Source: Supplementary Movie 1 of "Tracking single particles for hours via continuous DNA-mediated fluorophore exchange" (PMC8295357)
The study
The authors compare two ways of fluorescently labelling single particles for tracking. The test particles are flat rectangular DNA origami, carrying either one permanently attached dye or a DNA strand that short dye-labelled strands in solution can bind. No cells are used.

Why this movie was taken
It shows raw data for the single-dye particles. Each origami is designed to carry one fixed Cy3B dye, the only fluorescent label, so bright spots report Cy3B emission. Eight biotin anchors under the origami link it through streptavidin to biotinylated lipids in a glass-supported lipid bilayer (99% DOPC, 1% biotinylated lipid), which mimics two-dimensional diffusion. Imaging is by TIRF with 561 nm excitation in a buffer without oxygen scavengers; exposure 200 ms. Single greyscale panel, 700 x 700 pixels at 130 nm per pixel (about 91 µm across), no scale bar. The printed clock runs from 0 to 119 s; the 150 frames are about 0.8 s apart, played at 4x speed. The irradiance used for this file is not stated.

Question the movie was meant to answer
How do the number, brightness and positions of the fluorescent spots behave over two minutes of continuous imaging?

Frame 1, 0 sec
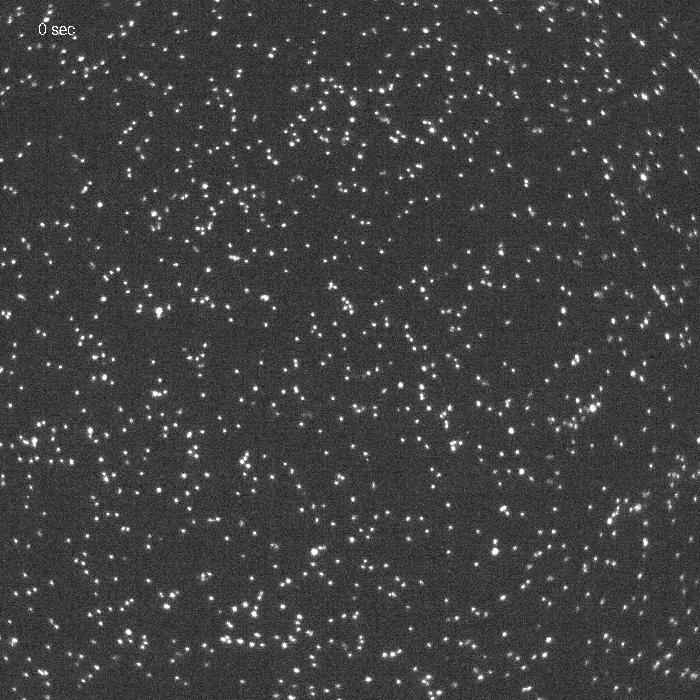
Each DNA origami is a rigid rectangular raft on a fluid membrane. Its biotin anchors bind streptavidin, which in turn holds biotinylated lipids in the supported DOPC bilayer, so the particle should stay in the plane and wander as those lipids diffuse. Drag from several linked lipids and the nearby glass probably makes it slower than a free lipid. Its only beacon is one Cy3B, which cycles between ground and excited states until a photochemical reaction destroys it. Dissolved oxygen has not been scavenged, so oxidative bleaching is a likely route. A bleached origami would keep diffusing unseen, and with no second dye its track would end. The movie therefore probes how long one fixed dye can report a particle's position.

At the start, the labelled population is largely emitting: many hundreds of separate spots are spread across the bilayer, dense enough that some neighbours overlap. Most have broadly similar brightness, as expected for one dye each; the few much brighter ones are probably clustered or overlapping origami. Several faint, smeared or curved spots suggest particles moving during the 200 ms exposure, though defocus could contribute. The dark background fits emission confined to the bilayer. One frame cannot yet establish mobility or bleaching.

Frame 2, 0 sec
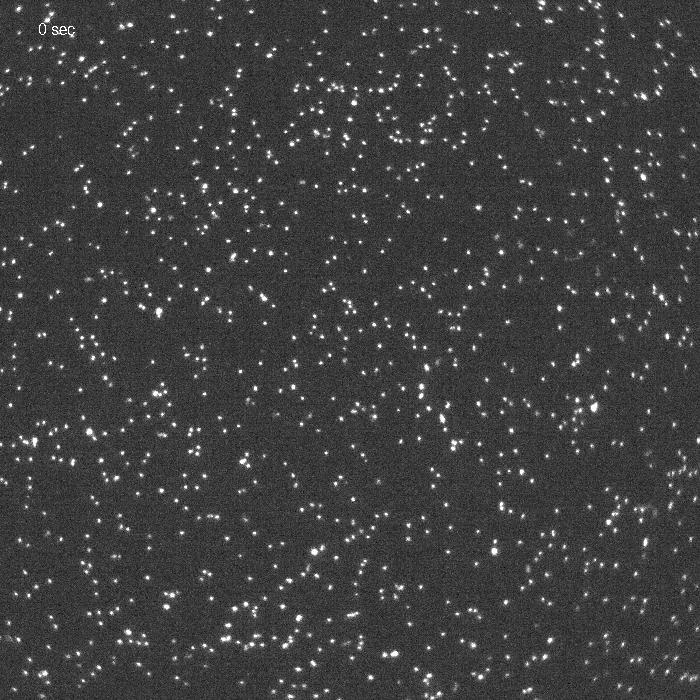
The bilayer is fluid and the origami are moving in it. Within one frame interval, under a second, many spots have shifted by up to roughly a micrometre, in differing directions and by differing amounts. That scatter fits independent Brownian motion of lipid-anchored rafts better than stage drift or flow, which would carry neighbours together. Small groups of neighbours have loosened or rearranged, so their closeness was at least partly chance.

Mobility is uneven. Several of the brightest spots and some ordinary ones have barely moved. The bright ones are probably aggregates held by more lipids, or particles caught on bilayer defects, though a short step can also occur by chance. Faint, smeared spots now lie in different places, which supports the earlier idea that fast movers spread their photons during the exposure.

Cy3B loss is already measurable in bulk: separate spots fall by about 5% and summed emission by about 7%, while typical brightness holds. Bleaching of single dyes is the likely cause, but individual losses cannot be separated from movement across one step this crowded.

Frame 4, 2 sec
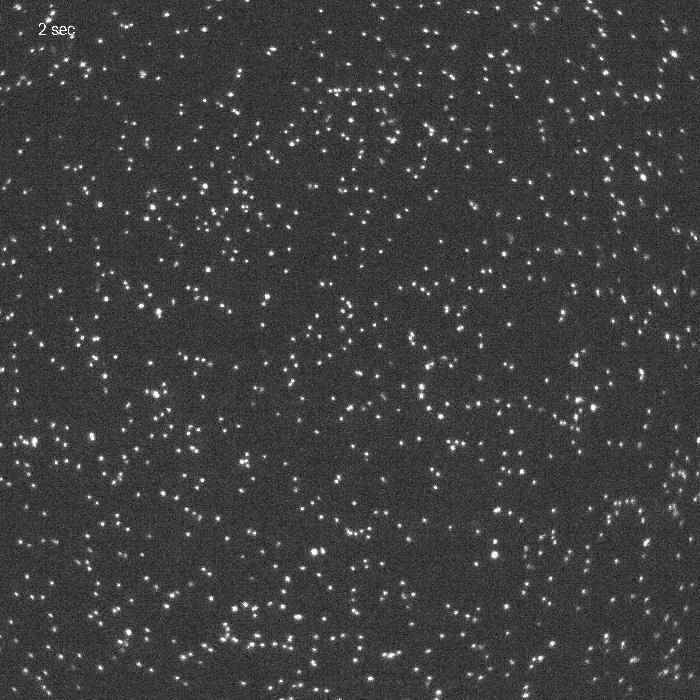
Diffusion keeps mixing the origami, and the extra time shows that some bright spots were only chance encounters. In the upper-middle part of the bilayer, an elongated bright spot has resolved into separate, dimmer particles about as bright as ordinary single-dye spots. Just below it, a dimmer particle has come away from a bright neighbour. Rafts that pass within the optical resolution of each other blur into one spot until they part, which favours overlap over binding in these cases.

Other particles barely move over both steps, including a close bright pair near the centre and several very bright spots, while ordinary neighbours drift past. Persistent low mobility makes a chance short step less likely for these and favours clusters or pinning on membrane defects.

Cy3B bleaching continues beneath this mixing. Separate spots fall by about 8%, and summed emission, which overlap hardly changes, by about a tenth. Typical brightness is unchanged, so dyes are dropping out while the rest emit as before.

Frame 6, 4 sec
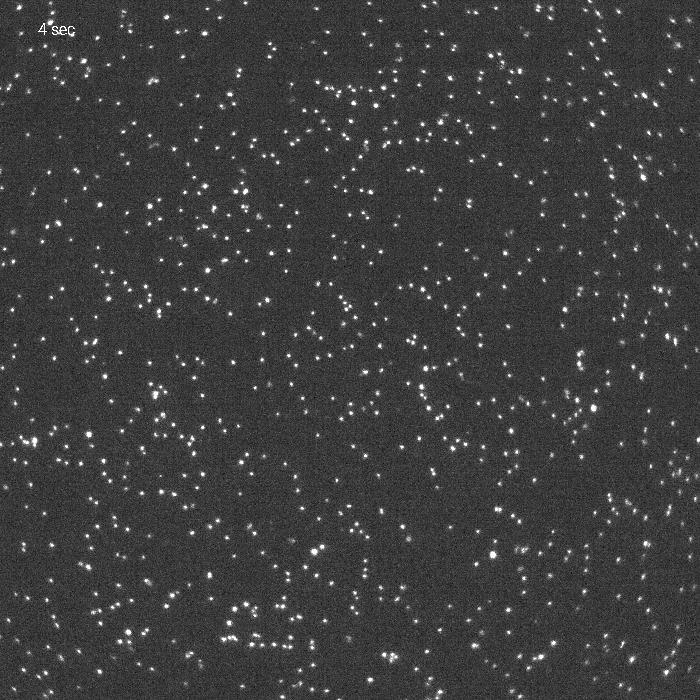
Diffusion still drives the changes, and close pairs now show how independent the origami are. In the upper-right part of the bilayer, an elongated spot splits into two particles that lie side by side and then change orientation while staying roughly 0.7 µm apart. An origami is only about a tenth of a micrometre across, so this gap is too wide for direct binding; they are probably separate rafts wandering near each other. Farther down, a dimmer particle moves off a bright, nearly still neighbour to about 2 µm, another chance overlap undone.

The slow class persists. The close bright pair near the centre and several very bright spots hardly move, which strengthens the case for clusters or pinning. Faint, blurred spots recur near the right edge, so local defocus may explain some of those I attributed to fast movement.

The emitting population looks slightly thinner, consistent with gradual Cy3B bleaching, but surviving spots keep their typical brightness.

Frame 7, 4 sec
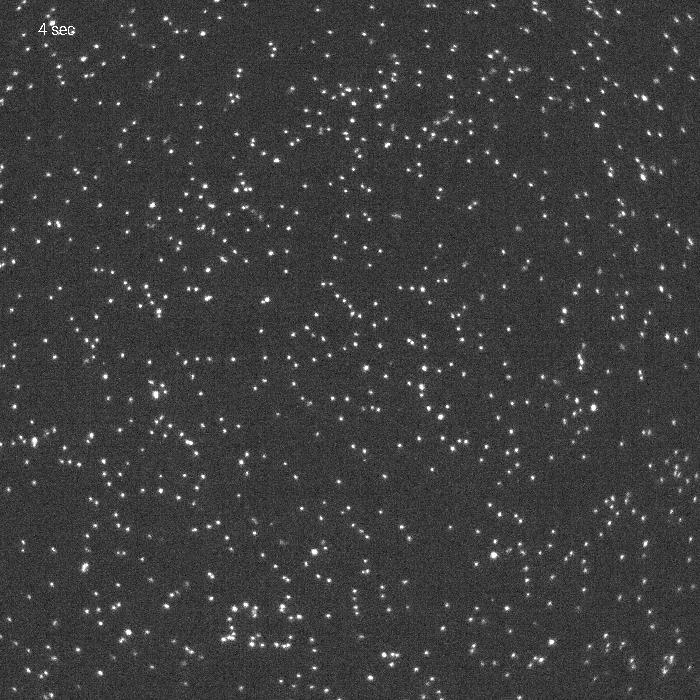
Diffusion makes chance encounters as readily as it undoes them. In the lower-middle bilayer, two side-by-side particles are replaced by one brighter, elongated spot, most simply two rafts passing within optical resolution. Nearby, a bright spot gives way to two dimmer ones about a micrometre apart. Such reversals favour passing overlap over binding, although identities are inferred across one crowded step.

The slow class now looks partly spatial. Below these particles, several in an arc and a short row almost keep their places while others nearby rearrange, so they may be held along a bilayer defect or patch edge. A very bright particle above them is also stationary, while the spot beside it shifts and dims, perhaps from blur or a change in overlap. Clustering remains possible for the brightest.

No Cy3B loss can be assigned to one particle here. Most dyes still emit at typical single-dye brightness, so this step shows mobility more clearly than bleaching.

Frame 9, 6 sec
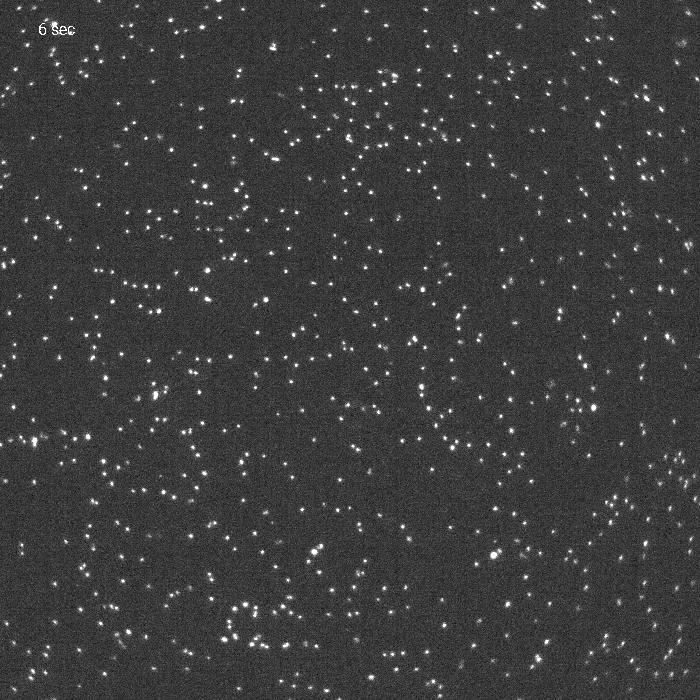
Diffusion now separates the bright, slow particles from their passing neighbours. Left of centre, a bright spot sheds a dimmer particle in successive steps, first adjacent and then about 1.5 µm away, while the bright one stays put. Below and right of centre, another bright spot elongates, then gives way to two dimmer ones just over a micrometre apart, as expected if two single-dye origami had overlapped. High brightness alone therefore does not identify a cluster; brightness that persists without movement is better evidence.

A short chain of particles near the centre loosens and spreads, so that alignment was probably chance. The lower-left arc largely keeps its shape, consistent with local pinning, although some of its neighbours rearrange.

The chain also leaves fewer recognisable members, and the population again looks slightly thinner, probably from gradual Cy3B bleaching. Dispersal and blur still prevent assigning a loss to any one particle. Surviving spots keep roughly the same brightness, as expected if each dye emits fully until it fails.

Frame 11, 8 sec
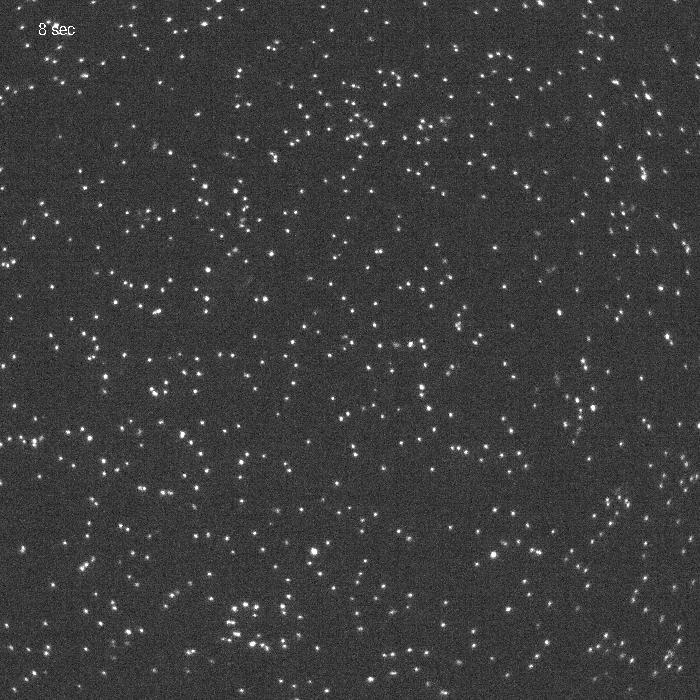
The slow, bright class proves to be mixed. Near the left edge, a very bright spot holds its place and brightness for most of this interval, then gives way to two small, dimmer spots almost touching. Left of centre, another resolves into a close pair with other dim particles nearby. Separation of overlapping origami explains both most simply, although bleaching of one Cy3B in a small cluster could contribute to the dimming. By contrast, two very bright spots in the lower half stay bright and still, so these remain the best candidates for pinned clusters.

Ordinary diffusion continues: one elongated spot left of centre splits into two particles, first about 1.2 µm and then 1.7 µm apart. Persistence over a few seconds is therefore weaker evidence for clustering than I suggested.

The emitting population again looks somewhat thinner, while typical survivors remain similarly bright, consistent with abrupt, independent bleaching of single dyes. Crowding still hides individual losses.

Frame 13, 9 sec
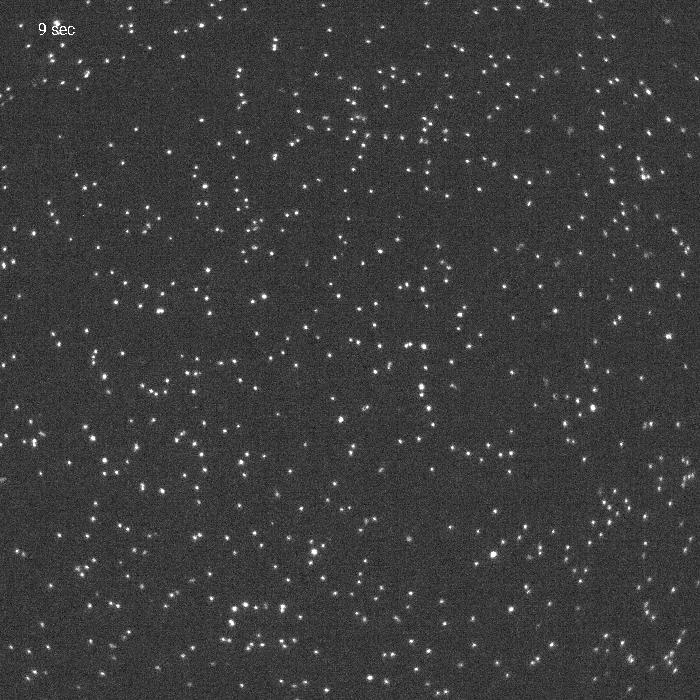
Ordinary diffusion now brings origami together as well as parting them. Just below centre, two neighbours about 1 µm apart merge into one brighter spot that lasts through the end of the interval, and above centre a touching pair also becomes a single brighter spot. Added Cy3B emission from two overlapping rafts explains both, without either dye changing. Left of centre, a touching pair changes orientation but stays within about the optical resolution; a weak association is possible, though slow neighbours could do the same.

The lower-left arc now looks less like a pinned structure. Its upper members largely hold, but its lower side rearranges and its brightest spot gives way to dimmer ones, so I gave local pinning too much weight there. The two very bright particles in the lower half remain in place, still the best cluster candidates.

Merging lowers the spot count without any dye failing, but it cannot explain the summed emission, which falls by about a tenth, as does the count. Cy3B bleaching therefore continues across the bilayer at an undiminished pace.

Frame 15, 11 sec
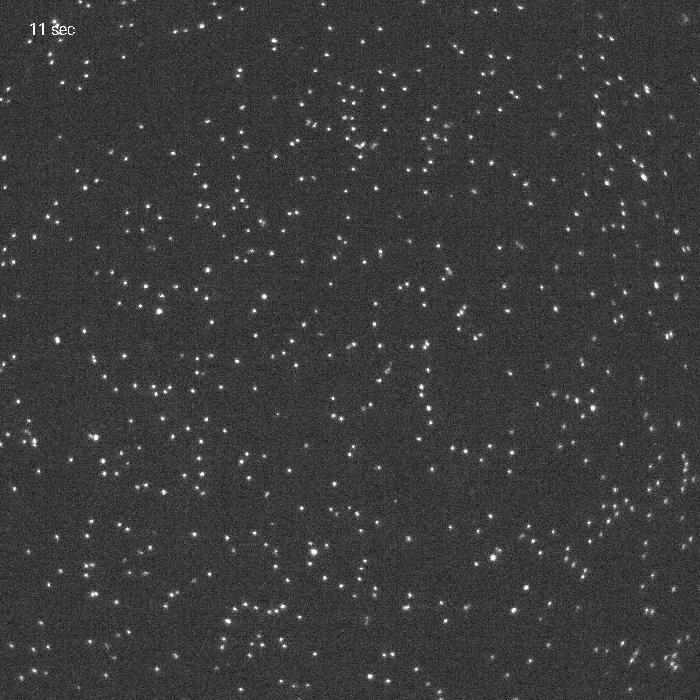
Diffusion reverses one of the mergers in my last note and makes another. Just below centre, the brighter merged spot stretches and then parts into two dimmer particles, so those origami were overlapping rather than bound. Near the left edge, two neighbours about 1.4 µm apart close in over successive frames and become one brighter spot.

A slightly different event occurs right of that parted pair: a bright spot drops to ordinary brightness within one frame step, without moving and with no obvious new particle beside it. Loss of one Cy3B from two co-located dyes would look like this, and it is the best bleaching candidate so far, although a partner that diffused away quickly could also explain it.

The touching pair left of centre has contracted into one compact bright spot, which keeps weak association possible. The two very bright particles in the lower half persist, one with only a slight shift. The population looks a little thinner, while most surviving dyes keep their usual brightness.

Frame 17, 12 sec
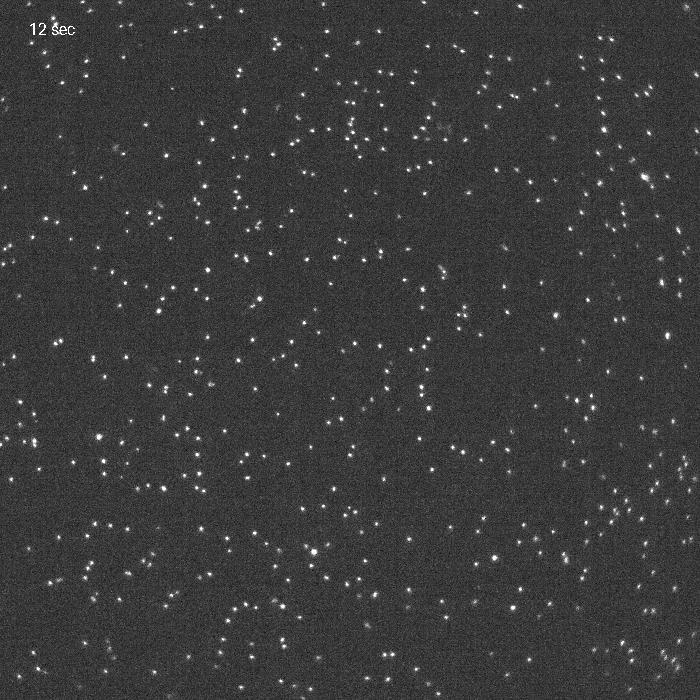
Cy3B bleaching now has a better single-particle candidate. Just below and right of centre, the lowest member of a short, slow row disappears between consecutive frames, while its three upper neighbours hold position and brightness. No obvious particle replaces it in that sparse area. Abrupt loss of one dye fits best, although a fast, blurred step or dark interval remains possible.

Diffusion also reverses the left-edge merger: the bright spot becomes two dimmer ones about 0.7 µm apart, so those origami had probably only overlapped. A touching pair near the right edge meanwhile merges into one.

Of the two persistent cluster candidates in the lower half, one dims markedly without shifting, after briefly elongating. That could be loss of a co-located dye or departure of a partner; the other stays bright. Left of centre, another bright spot dims and then recovers beside a faint companion, so one dimming step alone is weak evidence for bleaching, including in my last note.

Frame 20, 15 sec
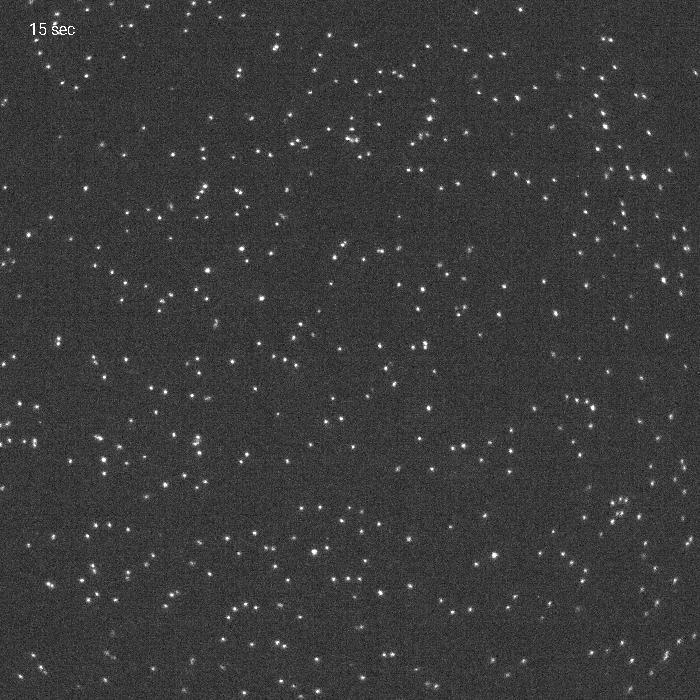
Cy3B loss now shows more clearly as a population trend: the field is visibly sparser, notably in the upper-middle bilayer and toward the lower right, while surviving dyes keep their usual brightness. Independent, all-or-none bleaching predicts this, though overlap hides some particles.

In the slow row from my last note, two close members persist at first and then are gone from their places by the end, while the particle just below stays put and bright. Bleaching of both is plausible, but two neighbours lost so close together could also include a fast step, so neither loss is certain. Near the right edge, a bright, nearly still spot drops to ordinary brightness, suggesting loss of one co-located dye or an unseen departure.

Diffusion continues. Near the centre, a stacked pair merges and reappears side by side, so the origami had only overlapped. Left of centre, a small group crowds together, then becomes one bright and one dim spot. Both cluster candidates remain in place.

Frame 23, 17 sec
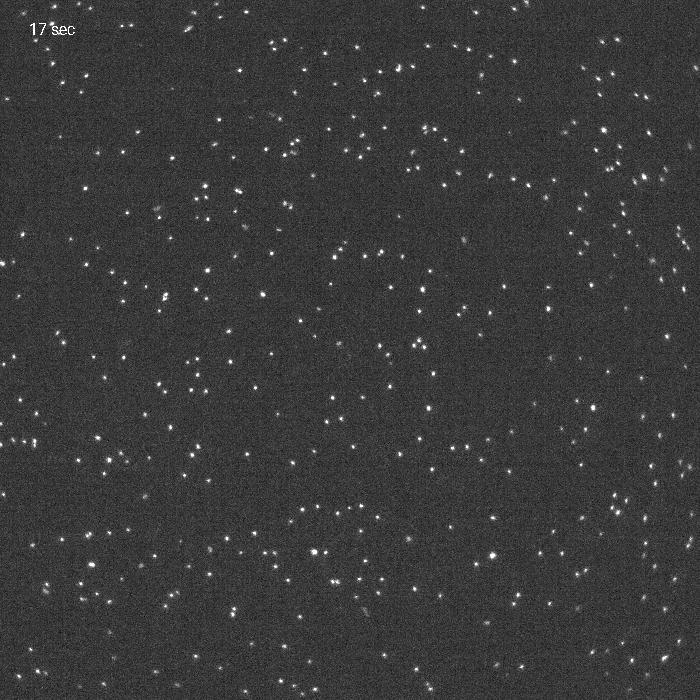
Cy3B loss now shows at near single-particle level just left of centre. Three origami in a short slanting row barely move over one step, then two are gone at the next with no obvious newcomer nearby, and a neighbour above the row vanishes one step later. Abrupt, separate losses beside still-visible particles fit one-step bleaching of one dye each, though a fast, blurred step is not excluded. The field is again sparser, while typical survivors keep their brightness.

Diffusion still drives most brightness changes. Left of and above centre, a bright spot gives way to two dim, smeared particles that end about 4 µm apart, so two mobile rafts had probably overlapped. Above centre, another bright spot breaks up, re-forms and parts again. Near the centre, a stacked pair and its neighbour resolve into a compact trio. Near the left edge, two particles merge briefly, then separate.

The two very bright particles in the lower half hardly move or dim, which keeps them as cluster candidates.

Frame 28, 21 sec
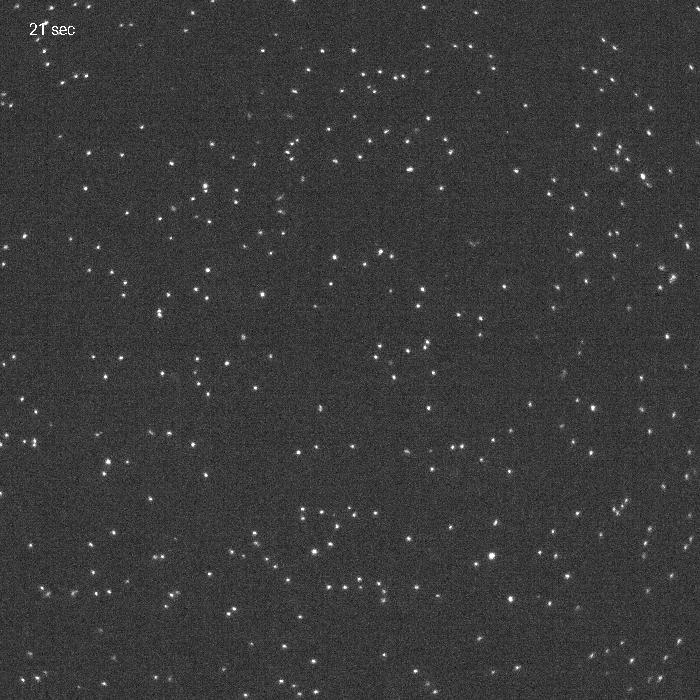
Cy3B loss keeps thinning the population, most clearly left of and below the centre, where perhaps half the earlier particles remain. Left of centre, one nearly motionless origami emits steadily for several frames, leaves only a faint trace in the next, and is then gone, while close neighbours hold their places. A dye bleaching partway through one 200 ms exposure would do this, since only its early photons would be recorded, although a fast step or defocus remains possible. Survivors still look typically bright, as expected for single dyes.

Diffusion continues to move the origami past each other. A close bright pair low in the bilayer opens to about 2 µm, while another farther right, about 1 µm apart, merges into one bright spot. The central trio loosens as one member leaves and two stay close.

Of the two cluster candidates, the right one is unchanged; the left stays put but ends dimmer, perhaps from losing one of several dyes or an overlapping partner.

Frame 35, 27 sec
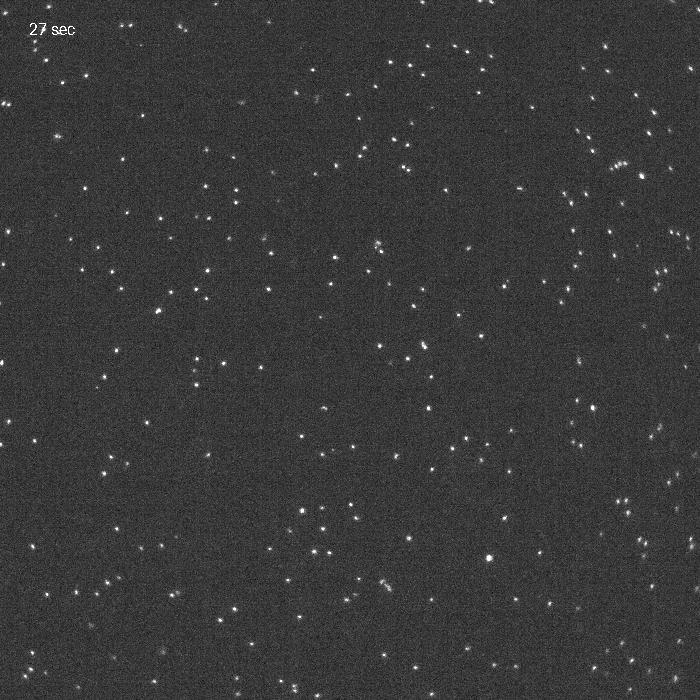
Cy3B bleaching continues to outpace any visible replacement. The emitting population falls by about a quarter, most clearly in the upper-left and upper-middle bilayer, where a compact group of about four origami dwindles until none remains nearby. Dispersal may account for some of these, but survivors elsewhere keep ordinary brightness, as all-or-none loss predicts.

Diffusion brings several origami in the upper right together: they crowd, partly fuse, then form a short row about half a micrometre apart. One member has sat at the same point since the first frame, so it is pinned there, and the others are most simply wandering past it. Near the centre, the close pair left from the trio separates, merges and reopens without drifting far apart. Weak association is possible, but two slow rafts would look similar. Right of centre, two stacked particles become one between them; overlap or loss of one dye both fit.

The right cluster candidate remains by far the brightest and moves little. The left one drops by about a quarter in a single step near 22 s without moving, as loss of one of several co-located dyes would produce.

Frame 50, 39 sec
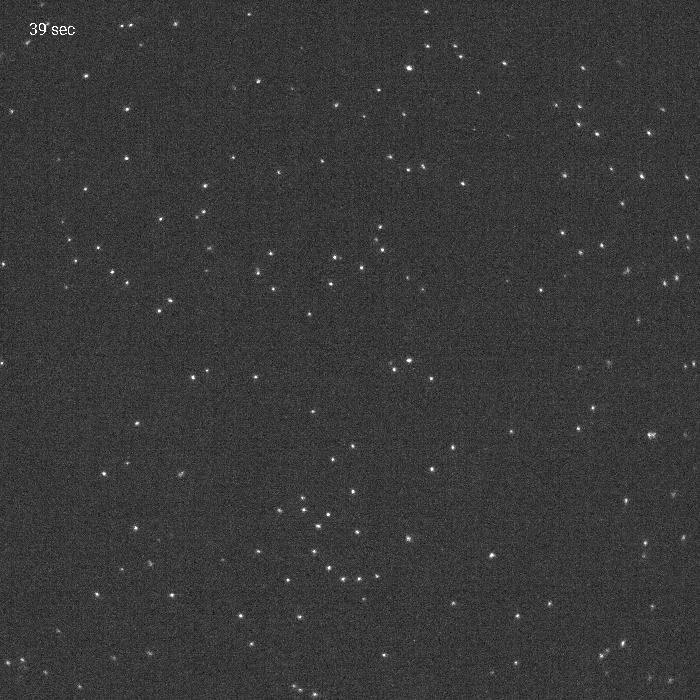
Cy3B bleaching now strips both bright clusters as well as single origami. The left candidate falls in one step near 35 s to the brightness of one dye, without moving, and the right one dims by about 40%, to roughly twice ordinary brightness. Successive loss of co-located dyes fits better than neighbours drifting off, since none is seen leaving. Across the bilayer the emitting population falls by about a third. Right of centre, an isolated origami wanders by only about a micrometre, emits steadily until late in the interval, and is then gone with no newcomer nearby, a strong case for one-step loss.

The upper-right row crowds, loosens and disperses, but its pinned member stays where it was. The gathering was therefore mobile rafts passing a fixed one, with no sign that the site held the others.

Many survivors left of centre, and some elsewhere, are almost exactly where they were 12 s ago, at single-dye brightness, while others have moved micrometres. These are probably single origami pinned to bilayer defects or the glass, so immobility does not require clustering.

